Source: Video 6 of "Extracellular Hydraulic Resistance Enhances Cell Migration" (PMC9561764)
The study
The authors place cultured mammalian cells, mainly the human breast cancer line MDA-MB-231, in ordinary medium (DMEM) or in medium thickened with methylcellulose (MC), and test how actin, ion channels and pumps, water flux, vesicle trafficking and calcium relate to migration on 2D surfaces.

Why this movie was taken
It belongs to the calcium part of the study. Live cells, presumably MDA-MB-231, were transiently transfected with GCaMP6m (shown in grey, brighter when cytoplasmic calcium rises), given fresh control or high-viscosity medium about 20 h later, and imaged by epifluorescence with a 40x objective, one frame per second for 5 min. The printed clock runs from 00:00 to 05:00 (min:s). Three image panels sit side by side without condition labels. By the order of the matching figure they are probably DMEM just after addition, 1% MC just after addition, and 1% MC after more than 3 h, but this is not confirmed. No scale bar.

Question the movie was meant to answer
Does the cytoplasmic calcium signal differ, in level or in its changes over time, between these medium conditions?

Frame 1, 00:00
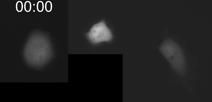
Each panel holds one cell, presumably MDA-MB-231, carrying GCaMP6m, a calmodulin-based sensor that fluoresces more when it binds calcium. Cells normally keep cytoplasmic calcium near 100 nM, thousands of times below the medium, because pumps export it or load it into the endoplasmic reticulum. Opening plasma-membrane channels, some sensitive to membrane tension, or ER release channels lets calcium flood in within seconds, and the pumps then clear it. Such signals can tune myosin contraction, actin and adhesion. The experiment asks whether thicker medium, which loads the membrane more heavily as the cell moves, alters this balance at once or after hours.

At the start, the cell presumed to be in fresh 1% MC gives by far the strongest GCaMP signal; it is compact and angular, with short pointed corners and small dark spots that are probably sensor-excluding vesicles or vacuoles. The presumed DMEM cell is rounded and dimmer, and the presumed long-term MC cell is dimmest, elongated and tapering to a faint tail. The bright cell may already have raised calcium, but transient transfection gives each cell a different amount of sensor, and a compact cell is thicker in epifluorescence. Only changes within each cell over time can separate these explanations.

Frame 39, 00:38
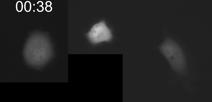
All three cells keep cytoplasmic calcium close to steady over these 38 seconds, with no flash and no spreading wave. GCaMP6m responds within a second or so, so a large whole-cell release should have shown up. Each cell's GCaMP signal does edge up by about 4-5%. In the presumed DMEM cell this comes almost entirely as one jump at about 00:17, too abrupt and small to read as calcium, whereas the presumed long-term MC cell rises smoothly. A change this size is near the limit of what one interval can tell us: influx and pumping are close to balance, or entry slightly leads. Local fluxes could escape this blurred epifluorescence view.

The presumed fresh-MC cell stays brightest without decaying. That argues against catching it on the falling side of a brief spike, but still fits either sustained high calcium or simply more sensor in a thicker cell. Its corners stay put. Its clearest dark spot, probably a vesicle or vacuole, also stays in place, while a fainter one near the side corner shifts slightly. The smoother, dimmer area inside is possibly the nucleus, from which this sensor is often largely excluded.

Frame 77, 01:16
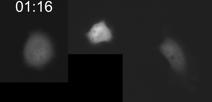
The presumed long-term MC cell brightens rather than dims: its GCaMP signal is now about 14% above the start, in a slow climb without flash or wave. Calcium entry or release may be slightly outpacing the pumps, although a slow focus change could add to it. The presumed fresh-MC cell has also gained about 8%, while the presumed DMEM cell stays within about 1% of its 00:38 level. The long-term MC cell's rise is useful because, if its identity is right, it has been in thick medium for hours; a slow rise there cannot be an immediate reaction to adding methylcellulose.

The presumed fresh-MC cell also drops by about 5% within a second at about 01:06. Bright and dim parts of the cell fall in equal proportion and the background dips with them, so this is a lamp or exposure change rather than calcium being pumped out. Steps of this size in that cell should not be read as signalling.

Inside it, the clearest dark spot and the smoother, dimmer area keep their places and contrast; only a fainter spot near the side corner shifts slightly. Its organelles are therefore largely held in position within a steady outline.

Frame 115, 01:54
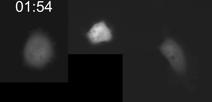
The presumed fresh-MC cell is now climbing progressively: its GCaMP signal is about 16% above the start, roughly twice the gain at 01:16. The presumed long-term MC cell is up by about 18%, after a small abrupt dip just before 01:54, and the presumed DMEM cell by about 6%. Calcium may be creeping up in cells in which entry or ER release runs slightly ahead of pumping. Because the rise is not confined to the freshly treated cell, something shared, such as recovery from handling or a response to the excitation light, is also possible.

No cell shows a flash or wave. In many non-excitable cells, calcium release spikes repeat every few tens of seconds to minutes. Nearly two minutes without one makes fast whole-cell oscillations unlikely here, but a slower rhythm remains possible.

The presumed fresh-MC cell still keeps its angular outline, so the rise so far comes without visible contraction or spreading. Its bright and dim parts brighten in the same proportion, as expected when the whole cytoplasm changes together. In the presumed long-term MC cell, the central dark spot stays in place.

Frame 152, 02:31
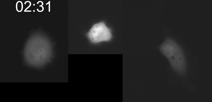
The presumed fresh-MC cell brightens faster in this interval, reaching about 28% above its starting GCaMP signal. Part of that arrives in abrupt steps of 3-4% that scale the whole cell and its background together, from the lamp or exposure, but a smooth climb continues underneath while the background returns to its old level. The total signal summed over the cell rises as much as its brightness, and a cell that merely thickens would only redistribute its sensor. A slow rise in cytoplasmic calcium is therefore a better explanation than thickening, although a slow rise in pH could also brighten the sensor.

The rise is proportionate: the dimmer, smoother region stays at about three quarters of the brightness of the bright side. No local calcium gradient is needed. Uneven thickness, organelle packing or a nucleus explains the pattern. The pointed corner begins to blunt, probably an early retraction of a weakly attached edge.

The presumed long-term MC cell has risen by about 21% and the presumed DMEM cell by about 8%. Neither shows a flash. Small dark spots near the long-term cell's central one are now visible, probably vesicles brought out by slight movement or focus.

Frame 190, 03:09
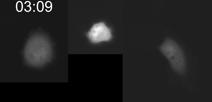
The presumed fresh-MC cell now shows shape change alongside its brightening. Its pointed corner has retreated slightly and become broader and flatter, and a small bulge has appeared on the flank opposite the vesicle-rich corner. Actomyosin is probably drawing in one attachment point while the cortex bulges nearby, though nothing here reports myosin. GCaMP is about 34% above the start, with the climb slowing. An upward step at 02:39 and a downward one at 03:05 are lamp or exposure changes, because they scale the cell evenly and move its background too.

The brighter side and the smoother, dimmer region keep a constant ratio as both brighten, which supports fixed differences in thickness, organelle packing or a nucleus over a calcium gradient. The main dark spot stays in place, while a fainter one near the side corner shifts a little.

The presumed long-term MC cell has climbed to about 28% above its start and the presumed DMEM cell to about 10%, both smoothly and without spikes. Slow brightening is therefore shared by all three cells, differing in size. The long-term cell's central dark spot stays put, as expected of a large vacuole held in place.

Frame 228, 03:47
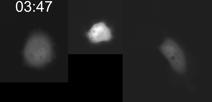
The presumed fresh-MC cell's calcium signal levels off in this interval, at about 35% above the start. Its small steps up at 03:18 and down at 03:35 affect bright and dim regions alike and carry the background with them, so they reflect the lamp or exposure. If calcium has risen, entry and pumping may now be coming into a new balance. The presumed long-term MC cell continues upward, to about 34%, and the presumed DMEM cell to about 13%. Bleaching can only lower the signal, so any bleaching makes these rises underestimates.

In the fresh-MC cell, the blunted corner and the flank bulge persist. The main dark spot stays fixed while a fainter one near the side corner shifts only slightly, which fits vesicles jostling locally better than steady transport. The brighter side and its dimmer neighbour keep their ratio.

The presumed long-term MC cell's tapered end, toward the faint tail, becomes brighter and more sharply bounded, although it does not move inward. Cytoplasm may be filling or thickening there, or that end may be coming into focus. Its central dark spot stays in place.

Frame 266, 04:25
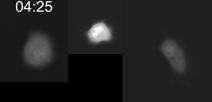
All three cells still brighten slowly, without a flash or wave. GCaMP is now about 18% above the start in the presumed DMEM cell and about 40% in both presumed MC cells. Most of the fresh-MC cell's gain in this interval is one step at about 03:56, which again scales the cell evenly and lifts its background, so its calcium is near a plateau. Its brightest region has also reached the top of the display range, hiding any further rise there. The presumed DMEM cell, by contrast, is speeding up. A gradual rise therefore does not require thick medium, although its size and timing may depend on it.

The fresh-MC cell keeps its blunted corner and the small bulge on the flank opposite the vesicle-rich corner. The bulge may be a small actin-based protrusion or an edge left proud as the neighbouring corner retracts, and no abrupt calcium change accompanies it.

In the presumed long-term MC cell, the tip of the faint tail fades while the cell body grows brighter. That suggests the tail is retracting or thinning, though it is close to the background. The central dark spot stays in place.

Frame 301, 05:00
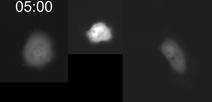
All three cells end the five minutes brighter than they began: by about 21% in the presumed DMEM cell, at least 40% in the presumed fresh-MC cell and nearly 50% in the presumed long-term MC cell. The fresh-MC cell holds its plateau in this last interval while the other two keep rising. No cell shows a flash or wave, so any calcium change is a slow shift in the balance of entry, release and pumping rather than spiking. A shared cause, such as stress from the excitation light, could contribute in all three. Separating these would need many cells, a ratiometric sensor, imaging at lower light or calibration with an ionophore.

The fresh-MC cell finishes with its once-pointed corner rounded. From that corner to the opposite base it is about 7% shorter than at the start, with its width unchanged, so it has contracted slightly. Its main dark spot has not moved, and the flank bulge persists without lengthening.

The presumed long-term MC cell's tapered end is brighter and sharper, and the tip of its faint tail has nearly disappeared, probably by retraction. Its central dark spot stays in place and its body does not visibly migrate. The presumed DMEM cell stays rounded.

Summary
Cells keep cytoplasmic calcium low by balancing channel entry and ER release against pumps; GCaMP6m reports shifts in that balance. All three cells brighten slowly, and none shows a rapid flash or wave. Above their own starting levels, the presumed DMEM cell gains about 21%, the presumed fresh-MC cell at least 40% (its brightest part reaches the display limit) and the presumed long-term MC cell nearly 50%. The time courses differ: the fresh-MC cell climbs fastest between about 01:30 and 03:00 and then levels off, the long-term MC cell rises almost steadily, and the DMEM cell speeds up in the last two minutes. Abrupt steps of about 5% in the fresh-MC cell are lamp or exposure changes, since its background moves with them, but the slow rise is not, since the background ends where it began. The fresh-MC cell's pointed corner blunts from about 02:31 and is rounded by 05:00, shortening the cell by about 7% along that axis. The long-term MC cell's tapered end becomes sharper and brighter, and the tip of its faint tail fades after 03:47.

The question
Partly. Level differs in every frame: the presumed fresh-MC cell is brightest, the presumed DMEM cell dimmer and the presumed long-term MC cell dimmest. Sensor amount and thickness could explain this ranking. Change over time is a slow rise in all three, about twice as large, relative to the start, in the two presumed MC cells. In other work, viscous loading raises membrane tension, opens the channel TRPV4 and lets calcium in (reviewed in PMC13565556), which would fit the larger rise. But the presumed DMEM cell also rises, and the presumed long-term cell is still rising although its medium was changed hours earlier, so the movie does not isolate an immediate response to viscosity. There is one cell per condition, panel identities are unconfirmed, and the cells were recorded separately. The dim long-term MC cell cannot show that calcium returned to baseline, because its earlier state was not recorded.

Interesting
1. All three cells brighten, including the presumed control. Calcium may rise because of the medium change, or because the excitation light stresses the cells; low levels of blue light are known to alter motility in PC3 cells (PMC8718804). A rise in pH could also brighten the sensor. I am confident of the brightening, not of its cause. Repeating it at several light doses, with a calcium-insensitive protein for a ratio and with calcium-free medium, would separate these.

2. The presumed fresh-MC cell retracts its corner as GCaMP brightens. Total signal rises with brightness, so thickening, which only redistributes sensor, is a poor explanation. Calcium may activate myosin through calmodulin and myosin light-chain kinase, but the brightening is under way before the corner visibly blunts and only that order is seen, not cause. Chelating calcium with BAPTA or inhibiting myosin would test it. The bright and dim regions keep a constant ratio throughout, so the pattern is probably structural, perhaps a nucleus, rather than a calcium gradient; a nuclear dye would check.

3. The presumed long-term MC cell sharpens its tapered end and loses its tail tip while the central dark spot stays in place. The tail may be retracting around an anchored vacuole, but the tapered end itself does not move inward, and focus could sharpen its edge. Confidence is low. Membrane and endolysosomal markers, with z-stacks over an hour, would test this.

